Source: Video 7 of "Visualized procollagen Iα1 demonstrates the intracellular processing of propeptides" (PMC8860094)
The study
The authors insert two fluorescent proteins into human type I pre-procollagen α1 and film living cultured cells to follow where the different parts of the molecule go. They use fibroblasts and hepatic stellate cell lines, the latter derived from a cirrhotic rat liver.

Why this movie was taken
It shows CFSC-2G cells, a poorly activated stellate cell line that responds to TGF-β, without TGF-β; a companion movie shows them with it. The cells express the construct Gr-CC: GFP (green) sits in the repeating structure domain of collagen and mCherry (red) in the C-propeptide. Overlap of the two appears yellow. Single panel, merged green and red channels, Zeiss LSM780 confocal time-lapse, magnification given as ×10. No clock or scale bar is visible in the first and last frames, and the frame interval is not stated. The black side bands are only video padding.

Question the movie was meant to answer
In stellate cells not treated with TGF-β, how are the green and red signals distributed within the cell, and does this change over time?

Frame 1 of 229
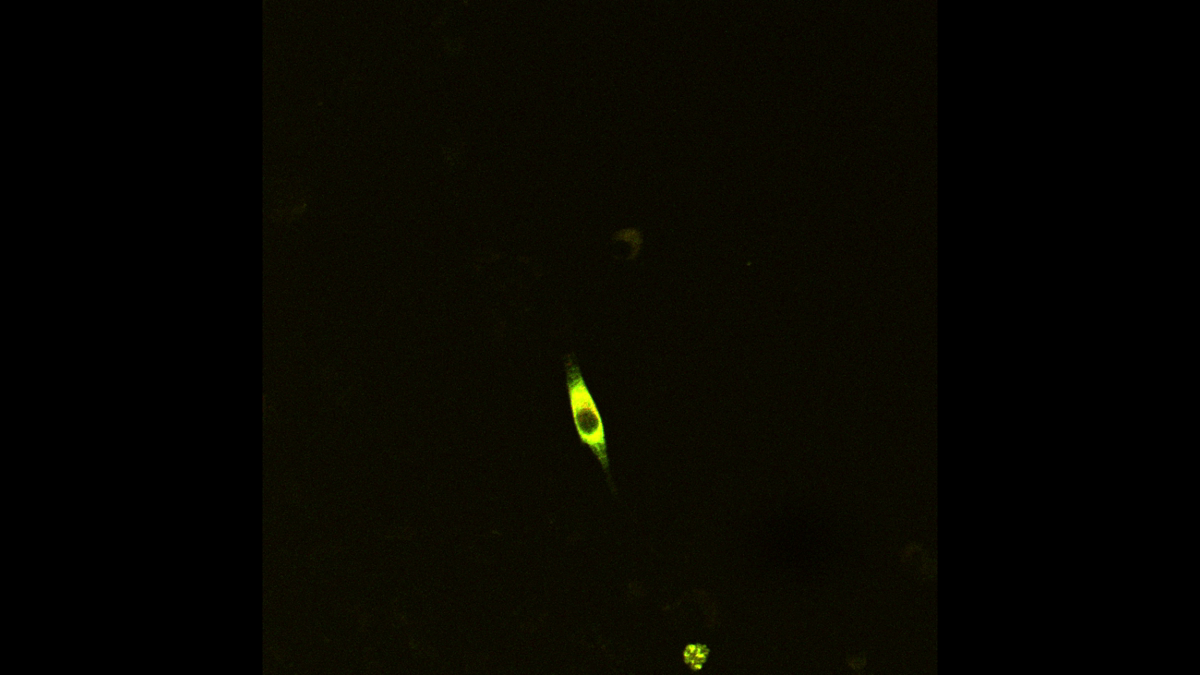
Hepatic stellate cells make the liver's type I collagen, and TGF-β normally pushes them to become collagen-secreting, myofibroblast-like cells. Procollagen α1(I) enters the rough ER as it is translated. There its C-propeptide aligns three chains so the triple helix can fold, and the trimer then moves through the Golgi to be secreted. In other work, C-propeptide removal is mostly attributed to BMP1-type proteinases at or after secretion. In Gr-CC, GFP reports the collagen body and mCherry the C-propeptide, so overlap is expected while the chain is intact, and separation could mean cleavage. The movie asks whether the two tags part company without TGF-β.

At the start, one spindle-shaped cell holds a large pool of both tags packed around an unlabelled nucleus, as expected for mostly intact procollagen in the ER and probably the Golgi, though saturation could hide small differences. The tapering processes carry less, with GFP relatively stronger and a few mCherry-rich spots near one tip and beside the nucleus. Those spots could be freed C-propeptide, or lysosomes, where acid dims GFP more than mCherry. Most neighbours express little or nothing, and a small, rounded, clumpy cell is probably dying. No extracellular collagen fibres are visible.

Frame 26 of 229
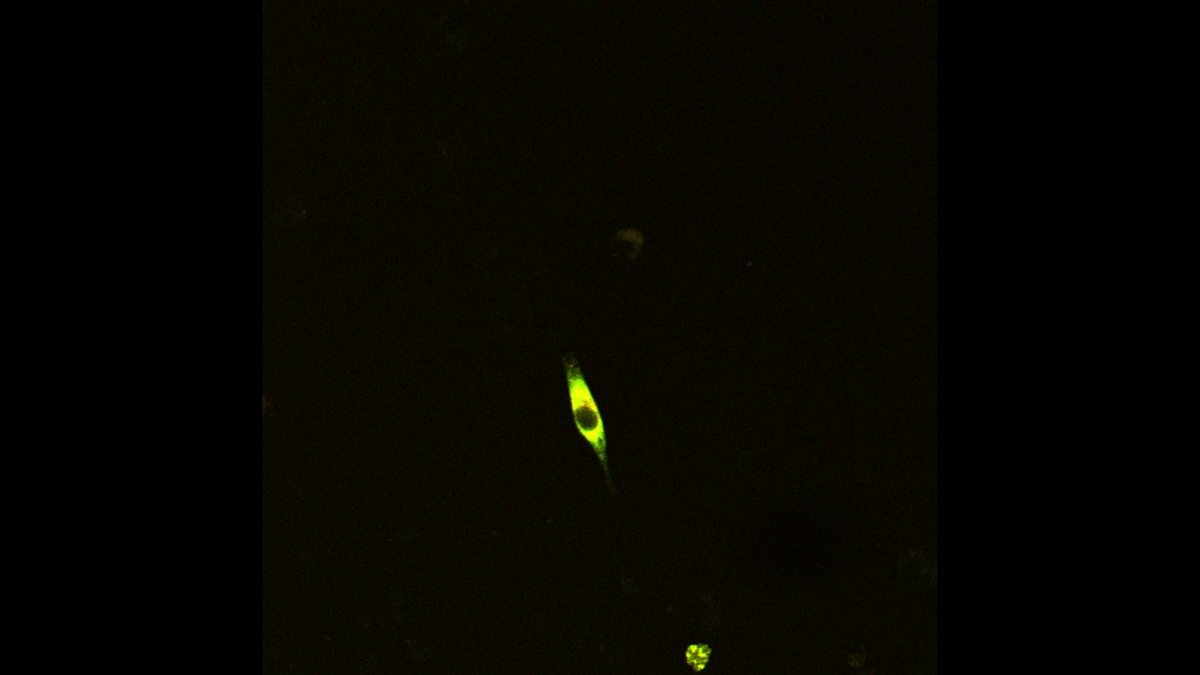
The stellate cell keeps most of its procollagen in one perinuclear pool where both tags still overlap, and their overall ratio has not changed since the start, so there is no wholesale separation of C-propeptide from collagen body. An unchanged ratio also gives no sign that young chains are gaining mCherry fluorescence as it matures.

The mCherry-rich material beside the nucleus persists on the side facing the broad process, now as fewer, discrete spots, with another bright spot just behind that process's tip. The juxtanuclear site is where Golgi and lysosomes usually cluster, so these are probably post-ER compartments. Cleaved C-propeptide and acid-dimmed GFP both remain possible, and persistence alone does not separate them.

The cell stays spindle-shaped with its broad tip in place and only slightly rounder, but its nucleus already sits about a tenth of its length closer to that tip, so the interior is starting to shift. No fibres appear outside it, and the clumpy rounded cell keeps its form.

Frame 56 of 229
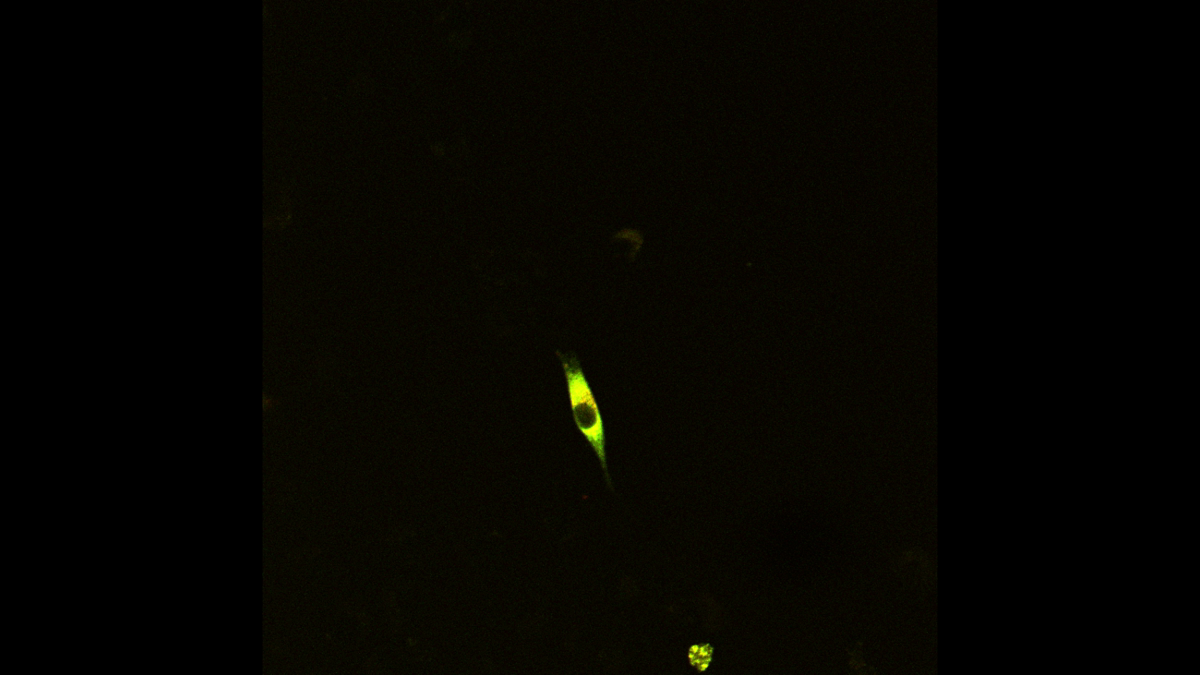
The stellate cell still keeps both procollagen tags together in its main perinuclear pool, but mCherry-rich compartments are more extensive beside the nucleus than a moment ago. They form a speckled cluster on the side facing the broad process, consistent with C-propeptide passing into Golgi-near or lysosomal compartments. The cytoplasm ahead of the nucleus leans more toward mCherry, while that behind it keeps its GFP-leaning ratio, so the change is local to one side of the nucleus.

The broad process pushes its tip forward by about a quarter of a nuclear length and ends with a narrow side projection that carries mCherry-rich signal. The nucleus follows by about an eighth of its length. Without TGF-β, some of this material therefore still reaches the cell edge, though secretion is not shown.

An mCherry-rich spot with little GFP appears just outside the labelled outline, beside the base of the thin process, and moves almost two nuclear lengths away along a nearly straight path. That path projects back to this cell's rear flank, so the spot could be released material, or a vesicle in an unlabelled neighbour crawling past. Its release was not seen, and no fibres form.

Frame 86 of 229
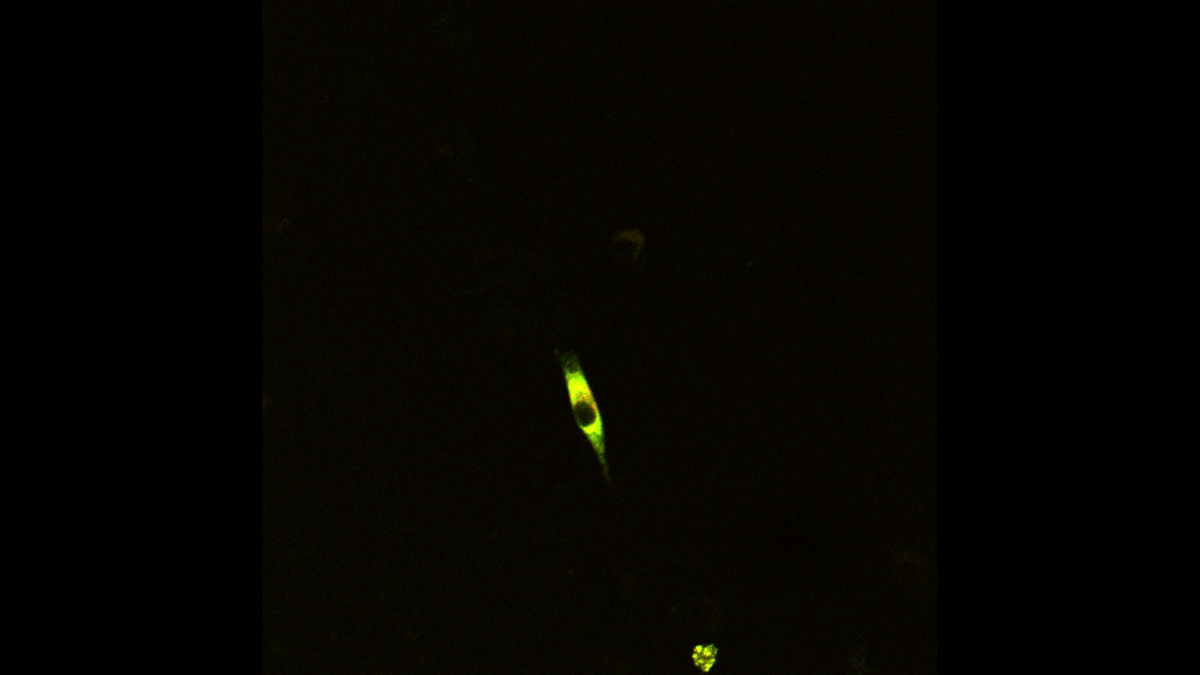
The stellate cell keeps both procollagen tags together in its main pool, while the mCherry-rich compartments beside the nucleus roughly double early in the interval, reach along one nuclear flank and then hold. Their fixed position fits a Golgi-near or lysosomal population, so C-propeptide signal is enriched locally without emptying the intact pool. The cell also shows mCherry-rich signal in its thin process, late in this interval, and keeps some in the side projection of the broad end. Transport toward both ends is plausible, but no carrier was seen making the trip.

The outlying mCherry-rich spot moves about three nuclear lengths farther away on a fairly steady course, dimming at the end. The spindle cell's nucleus creeps the opposite way, so this is not field drift. An unlabelled migrating neighbour probably carries the spot, although material shed by this cell is not excluded, making it weak evidence for secretion. No fibres form.

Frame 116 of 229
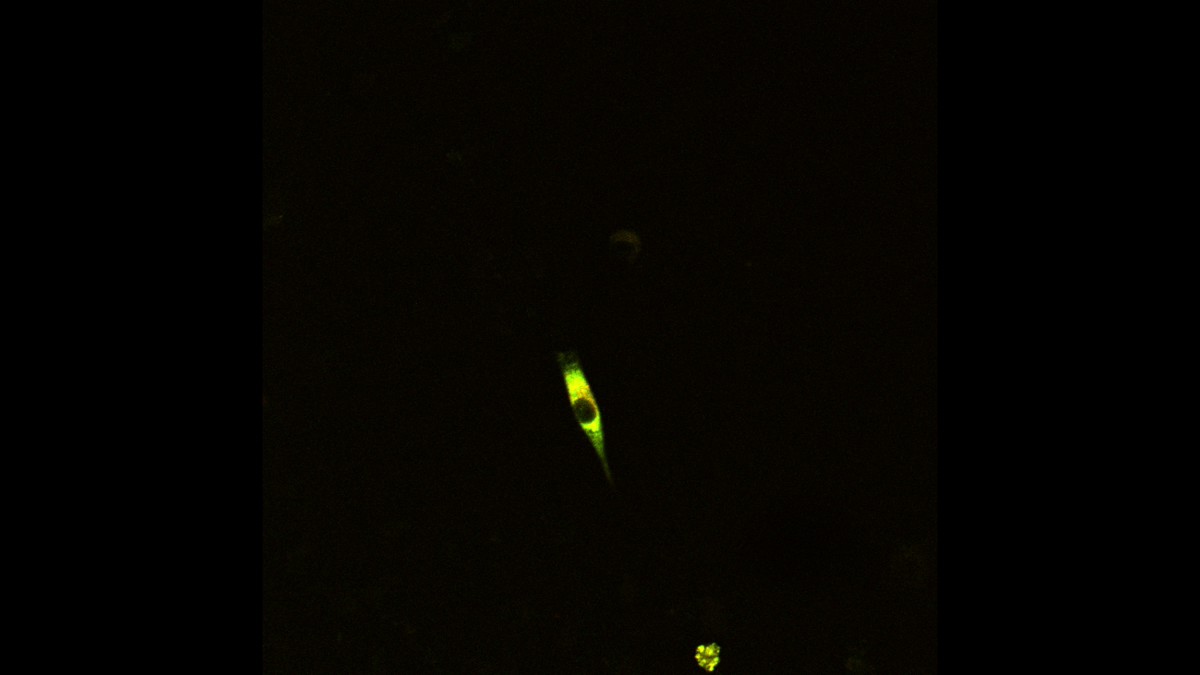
The stellate cell still holds both procollagen tags together around its nucleus, so intact-looking procollagen remains the dominant pool without TGF-β. The mCherry-rich compartments stay between the nucleus and the broad process and along the same nuclear flank, though they look patchier. They cover about the same area as before, with no further build-up, so any supply of separated C-propeptide is probably roughly matched by removal, or the compartment is simply stable.

The broad process loses its mCherry-rich side projection early in the interval and then keeps a blunt, dim edge where GFP is relatively stronger. The cell probably drew the projection back, and its mCherry-rich contents could have moved inward or left focus. Signal at the edge was therefore transient, whereas the thin process still carries some mCherry-rich signal.

The outlying mCherry-rich spot recovers its brightness and travels about two nuclear lengths farther from the cell, so it had not been lost when it dimmed. Its sustained travel over many cell widths fits a spot carried by a crawling, unlabelled cell better than freely drifting debris. No extracellular fibres appear.

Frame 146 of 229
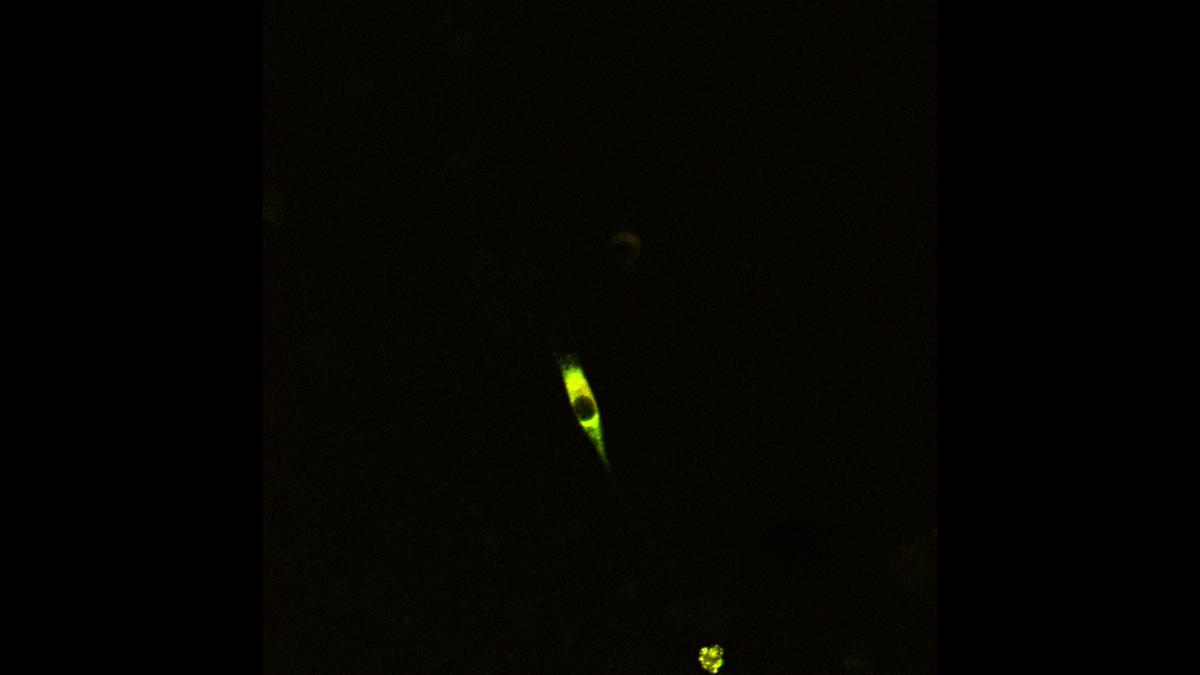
The stellate cell still overlaps both procollagen tags around its nucleus, but it holds less of them than at the start: whole-cell signal is down by nearly a fifth, with the ratio unchanged and most of the loss behind the nucleus. Procollagen leaving or being degraded faster than it is made would remove both tags together in this way. A slow upward focus drift could contribute, since the rounded cell brightens meanwhile.

The mCherry-rich compartments between the nucleus and the broad process shrink to about a third of their level at the start of the interval, ending as a softer patch with less of a streak along the nuclear flank. Vesicles dispersing, emptying or leaving focus could explain this, and it argues against accelerating cleavage or lysosomal delivery. The thin process keeps weak mCherry-rich signal near its tip.

The nucleus and the dense pool ahead of it keep creeping toward the broad process, by about a tenth of a nuclear length, and the labelled tip of the thin process starts to shorten. The rounded cell shifts the other way, so this is internal repositioning rather than field drift. The outlying mCherry-rich spot moves on a little and then disappears. The broad edge extends no lasting projection, and no fibres form.

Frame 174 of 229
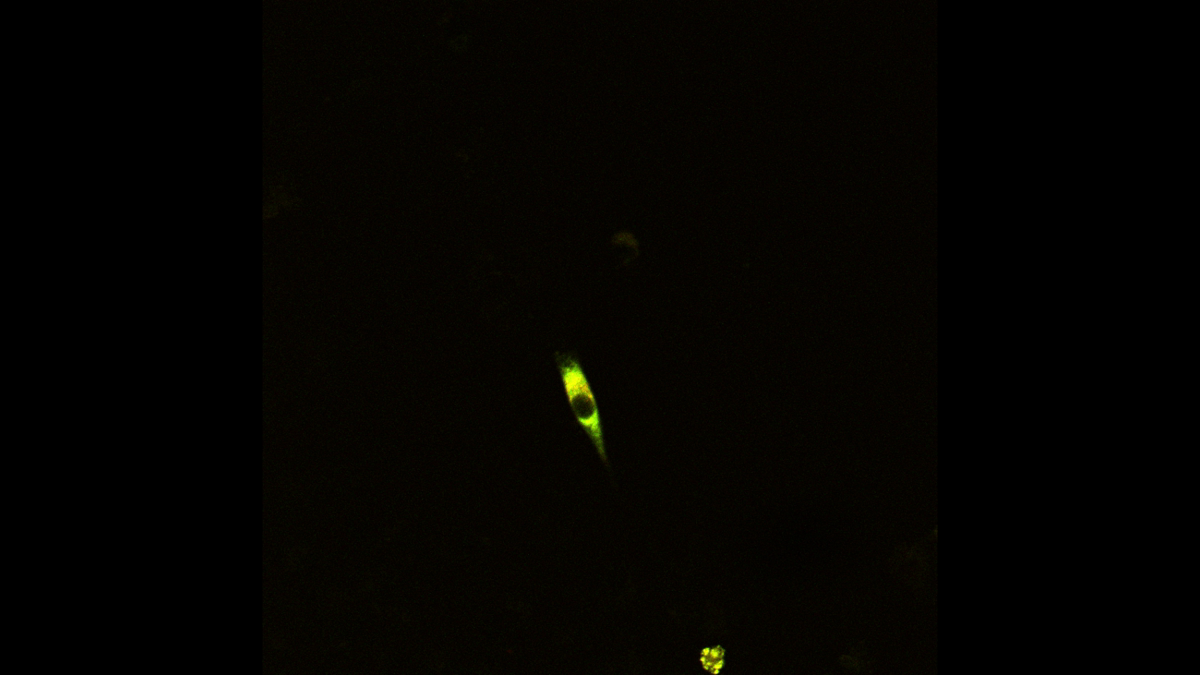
The stellate cell still keeps both procollagen tags together around its nucleus, while the mCherry-rich compartments on the broad-process side sharpen again into a speckled patch from about the middle of the interval. The recovery is partial, leaving them well below their extent before they faded, so some vesicles probably regrouped or came back into focus while the population as a whole has shrunk. The patch stays confined there, which fits a Golgi-near or lysosomal population better than C-propeptide cleavage spreading through the pool.

The nucleus continues its slow creep toward the broad process, by about a tenth of its length. The labelled contents of the thin process draw in the same direction while the broad edge stays put, so the cell probably pulls its rear cytoplasm slightly forward without migrating. The withdrawing tip becomes relatively richer in mCherry, perhaps because mCherry-rich vesicles stay there as the ER recedes.

Both tags go on declining together, and a faintly expressing neighbour keeps a constant ratio between them, so neither cell shows selective loss of the collagen body. No extracellular fibres appear.

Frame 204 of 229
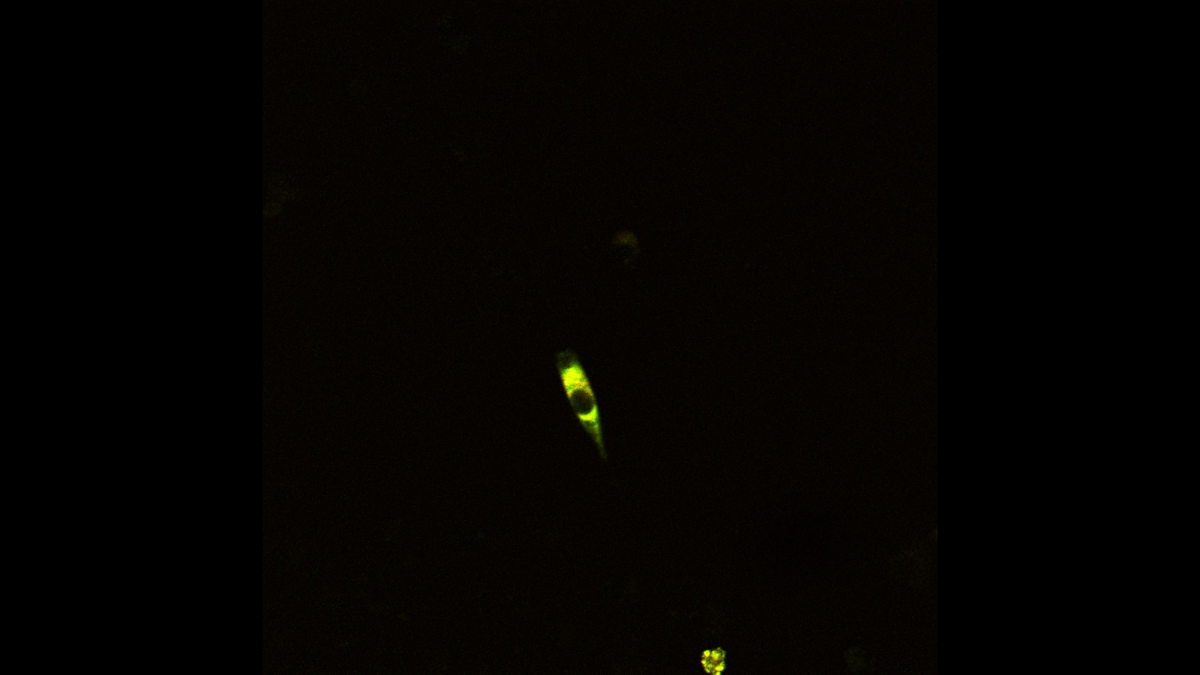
The stellate cell still keeps both procollagen tags together around its nucleus, but its interior goes on shifting toward the broad process. The nucleus advances by roughly a fifth of its length, twice as far as in the last interval, and narrows the zone of dense procollagen ahead of it. The labelled thin process shortens from behind while the broad edge stays where it was. This probably reflects actomyosin pulling the rear forward, though no cytoskeleton is labelled.

The mCherry-rich compartments move with the nucleus, and end as a sparse, streaky band across its front rather than a patch mainly along one flank. Staying close to the nucleus fits Golgi-near or lysosomal vesicles, and they continue to dwindle rather than build up. The thin process almost loses its mCherry-rich tip signal about midway, through withdrawal or loss of focus, with a faint trace at the end; release is not seen.

Both tags fall by a similar small fraction in the whole cell, so the loss still takes collagen body and C-propeptide together. No extracellular fibres appear.

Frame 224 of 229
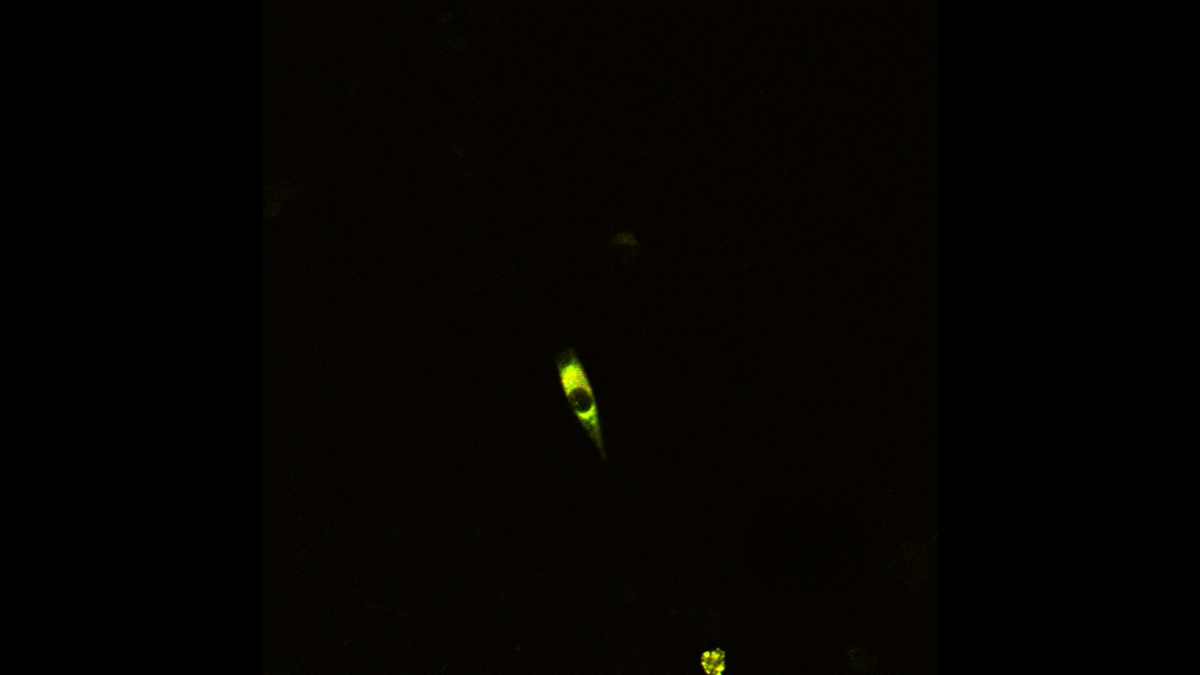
The stellate cell still keeps both procollagen tags together ahead of its nucleus, so the collagen body and C-propeptide remain broadly co-distributed without TGF-β. Its mCherry-rich band breaks into sparse spots and then shows as a narrow edge along one side of the nuclear front. This enrichment is now far weaker than at its fullest, with both tags still present around it. Vesicles emptying, dispersing or leaving focus could all explain that.

A small GFP-rich spot appears inside the nuclear outline at the end of the interval. It is seen at only one time point, although fainter specks showed there earlier and vanished. It is probably ER lying over the nucleus or in a fold of its envelope, since secretory procollagen should not enter the nucleoplasm. A compartment holding collagen body without C-propeptide is possible, but one brief spot cannot show cleavage.

Behind the nucleus, the dense crescent thins and speckled GFP-leaning signal spreads into the thin process, suggesting ER rearrangement; the process's tip shows some mCherry-rich signal again. The nucleus advances by only about a tenth of its length, the rear tip no longer withdraws and the fall in total signal pauses, so the forward pull has eased. No extracellular fibres appear.

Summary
Stellate cells translate procollagen into the ER, where the C-propeptide aligns three chains for triple-helix folding, and then export it through the Golgi. Here GFP marks the collagen body and mCherry the C-propeptide. From frame 1 to 225 (23 images, most held for ten frames), one spindle-shaped cell keeps a large perinuclear pool carrying both tags, probably mostly intact procollagen in the ER. Both tags decline together by about 29%, most strongly behind the nucleus, with an unchanged whole-cell ratio. mCherry-rich compartments beside the nucleus, facing the broad process, are present from the start, roughly double by frames 66–75, hold until about 130, shrink by 146, recover partly around 160 and dwindle by 224. They could be Golgi-near vesicles with freed C-propeptide, or lysosomes where acid dims GFP; other work estimates that about a fifth of new type I procollagen is degraded in lysosomes (PMC6331724). An mCherry-rich projection at the broad end is present at frame 56 and gone by 116. The nucleus creeps toward the broad process throughout, by almost one nuclear length, and the labelled thin process shortens late, probably through contraction at the rear. No extracellular fibres appear, and secretion is never seen directly.

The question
Without TGF-β, this stellate cell holds both tags mainly together around its nucleus (frames 1–224). Separation is local: mCherry-rich spots lie between nucleus and broad process (strongest in frames 66–135), with transient mCherry-rich signal at the cell ends (56, 86, 174), while GFP is relatively stronger behind the nucleus throughout. The local pattern rises and falls, but the tags do not progressively part.

The movie answers distribution and change partly. It shows the pattern clearly, but in essentially one bright cell, with GFP saturated early, unknown timing and no separate channels. Because GFP saturates early, its decline is understated. A slow focus drift could add to the decline, since a rounded cell brightens meanwhile. The movie cannot tell cleavage from acid-dimmed GFP or show secretion. In the TGF-β companion movie several cells hold mCherry puncta around the nucleus with almost no GFP, unlike this cell, but so few cells do not prove a TGF-β effect.

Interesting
1. The tag ratio is polarised along the cell from the start: at matched brightness, cytoplasm ahead of the nucleus holds relatively more mCherry than that behind it, and the difference grows until about frame 86. The rear ER could hold newer chains whose mCherry has not matured, or post-ER traffic could concentrate ahead. Fairly sure of the pattern, unsure of the cause. Test with unsaturated ratio imaging, ER, Golgi and lysosome markers, swapped tags and cycloheximide.

2. The nucleus advances steadily (frames 1–224), fastest around frames 174–204, and the labelled rear shortens mainly after about frame 130, while the broad edge gains only a quarter of a nuclear length, all before about frame 60. The cell may contract its rear without migrating, or ER may withdraw from a process that stays extended. Sure of the shift, unsure of the mechanism. Test with membrane and actin labels, plus blebbistatin.

3. An mCherry-rich spot with little GFP appears beside the cell (frames 36–45) and travels about eight nuclear lengths away before disappearing after frame 135. Its path projects back to the cell's rear flank. The cell may have shed it, or a migrating neighbour may carry ingested C-propeptide or its own vesicle. Sure of the track, low confidence in its origin. Test with a membrane dye and by co-culturing expressing cells with unlabelled ones.

